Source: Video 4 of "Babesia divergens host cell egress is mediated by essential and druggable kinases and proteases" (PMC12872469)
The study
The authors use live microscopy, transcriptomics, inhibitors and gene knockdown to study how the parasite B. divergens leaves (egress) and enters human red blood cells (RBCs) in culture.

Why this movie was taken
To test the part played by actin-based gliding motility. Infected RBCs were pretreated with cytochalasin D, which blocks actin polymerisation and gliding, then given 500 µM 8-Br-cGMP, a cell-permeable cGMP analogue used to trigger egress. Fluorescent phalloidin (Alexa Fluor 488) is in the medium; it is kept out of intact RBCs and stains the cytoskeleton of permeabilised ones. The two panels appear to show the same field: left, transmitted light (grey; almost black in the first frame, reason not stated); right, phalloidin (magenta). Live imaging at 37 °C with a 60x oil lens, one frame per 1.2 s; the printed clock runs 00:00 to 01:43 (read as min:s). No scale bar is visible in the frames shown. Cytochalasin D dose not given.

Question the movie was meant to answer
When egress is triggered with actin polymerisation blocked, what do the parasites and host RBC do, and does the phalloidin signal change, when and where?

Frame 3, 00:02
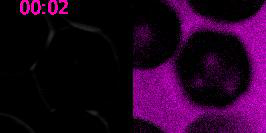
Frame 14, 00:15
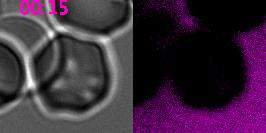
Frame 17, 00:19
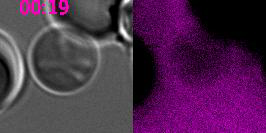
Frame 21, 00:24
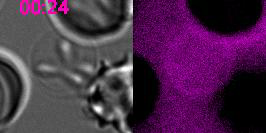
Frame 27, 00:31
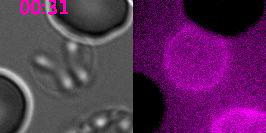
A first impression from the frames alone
The host becomes a smaller, round profile before it has visibly lost its haemoglobin. Seen: the outline buckles, then within about one or two 1.2 s frames the host is a smooth circle roughly a tenth or more narrower. Its interior is still grey, and phalloidin is already entering. Haemoglobin contrast is gone about a frame later. Known: a disc that turns into a sphere at constant membrane area has a smaller projected diameter, so the narrowing fits sphering without much membrane loss. Inference: water and small solutes may enter through an early conductance, with a larger opening following for haemoglobin. That would be a two-step lysis, faster than classical slow colloid-osmotic swelling. Sudden failure of the skeleton's attachment to the membrane could also round the cell.

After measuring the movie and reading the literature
Infected red cell rounds up before haemoglobin fades
When Babesia parasites break open their host red blood cell, the cell snaps into a smaller round ball about a second or more before its haemoglobin contrast disappears (5 of 5 events viewed), an order that the source paper already describes and shows, together with dye entry, for this very cell.

Untested first: no movie here can decide why the cell rounds. That would need graded dyes, an osmoprotectant or volume imaging at high frame rate, and none exists in this set. What follows is an order of events, not a mechanism.

The first reader saw correctly. In the one followed cytochalasin-treated cell the outline buckles in frames 14-16, and one frame later the host is a smooth circle. The dye-excluding shadow had a radius of 38-40 px and the later stained ghost 33-34 px, in line with the transmitted rim of 34 px at frame 17, although the shadow at frame 17 itself fits only 28.5 px. At that frame the interior is as grey as before, yet phalloidin has risen from about 1 % to 47 % of the outside level. One frame later the grey is nearly gone and dye is at 79 %.

Rounding before fading was seen in 5 of 5 egress events: the main cell, one each in Videos 1 and 5, and two in Video 6. Four have numbers; Video 5 is by eye. Dye timing was scored in one cell only. Saponin-treated cells also look smooth and round before fading, so the order is not special to parasites. The single saponin cell fitted also narrowed slowly, from 34 to about 32 px, so it is not a clean control for shrinkage.

The simplest account is one breach: water and small molecules equilibrate, the cell rounds, and the larger haemoglobin leaves later. Sphering fits the main cell (ratio 0.82-0.89). The small-then-large opening is neither shown nor excluded, since dye is already inside when rounding is first seen. Swelling is not shown either: one ASP3-knockdown cell reaches 0.71-0.75, possible at almost constant volume, and the main ghost does not expand. The other ASP3-knockdown sphere seems to widen by 10 %, but neighbours disturb that outline. Skeletal contraction remains open.

The paper already states the sequence for this movie: ruffled, reduced diameter, round, infiltrated by phalloidin. Fig. 1h prints it and draws the middle cell as partly emptied; Fig. 4f,g show round grey ASP3-knockdown cells. Beyond it, the nearest precedent I opened is electroporated red cells, which become smooth spheres and then lose haemoglobin over about 1.5 s; saponin also gives spherocytes before lysis.

What is left is measurement of one cell, and a weak lead from 2 of 2 ASP3-knockdown cells in one movie that the interval between rounding and emptying lengthens.

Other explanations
(a) Two-step lysis, a small conductance then a separate larger opening, about 20 %. For: 2 of 2 ASP3-knockdown cells stay round and grey for seconds before fading. Against: in the 1 cell scored with dye, a dye larger than ions is in at the first round frame. Needs graded-size probes; not available.
(b) Contraction or failed attachment of the skeleton rounds the cell before it leaks, about 20 %. For: buckling with no dye entry in frames 14-16, spiculation before the smooth sphere in the upper Video 6 cell, ratio 0.71-0.75 in the lower cell. Against: rounding and dye entry are not separated at 1.2 s in 1 of 1 cell. Needs dye at high frame rate; not available.
(c) Focus, halo or display artefact, about 5 % as the full account. For: halo width changes sharply between frames 16 and 17, and the Video 1 sphere is defocused. Against: the fluorescence outline shrinks too, the background is stable, and 5 of 5 events agree in order.
The remaining few per cent is left unassigned.

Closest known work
Nearest: PMC12872469 (source, passages opened): same cell, same order stated and drawn. Left as new: only numbers for diameter, dye and grey in one cell, and the untested two-step idea.
PMC10097772 (passages opened; electroporated human red cells): shrinkage and spiculation, swelling to a smooth spherocyte, then haemoglobin loss over about 1.5 s. Same order of sphere then fading; trigger differs, no parasite, swelling stage shown there and not here.
PMC11987960 (passages opened; detergents): discocyte to echinocyte to spherocyte before saponin haemolysis, read as colloid-osmotic; minutes rather than seconds.
PMC6148197 (passages opened; B. divergens egress 2018): host loses optical density and size during and after egress, haemoglobin release only suggested; says it loses its tense spherical shape, which differs from rounding first.
PMC3564835 (passages opened; P. falciparum): vacuole swelling, reduced red cell compartment and membrane poration before rupture; B. divergens lacks that vacuole.
PMC8778525 (abstract opening only): pore-induced swelling leading to haemolysis.
PMC10002801 (search hit only, not opened): preprint of the source.

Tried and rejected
The transmitted-light rim search locked onto parasites and neighbours in many frames after 21. The boundary tracker failed on the upper Video 6 cell before frame 28 and during spiculation, and on the lower cell around frames 56-64, where it jumped to 32-35 px; the ring fit gave 30.5-31 px there. Ring fits in Video 6 after frame 66 and Video 1 after frame 18 are unreliable. Ghost expansion was sought as a sign of swelling: none in the main cell (33-34 px), an apparent 10 % in the upper Video 6 sphere that neighbours may explain. Saponin as a no-shrink control: a slow decrease was measured in the 1 cell fitted, so the claim of no shrinkage made in my first report is withdrawn. A spiculated saponin cell becomes a round ghost that by eye is not smaller (not measured). Radii were not converted to volume: no scale, no z information.

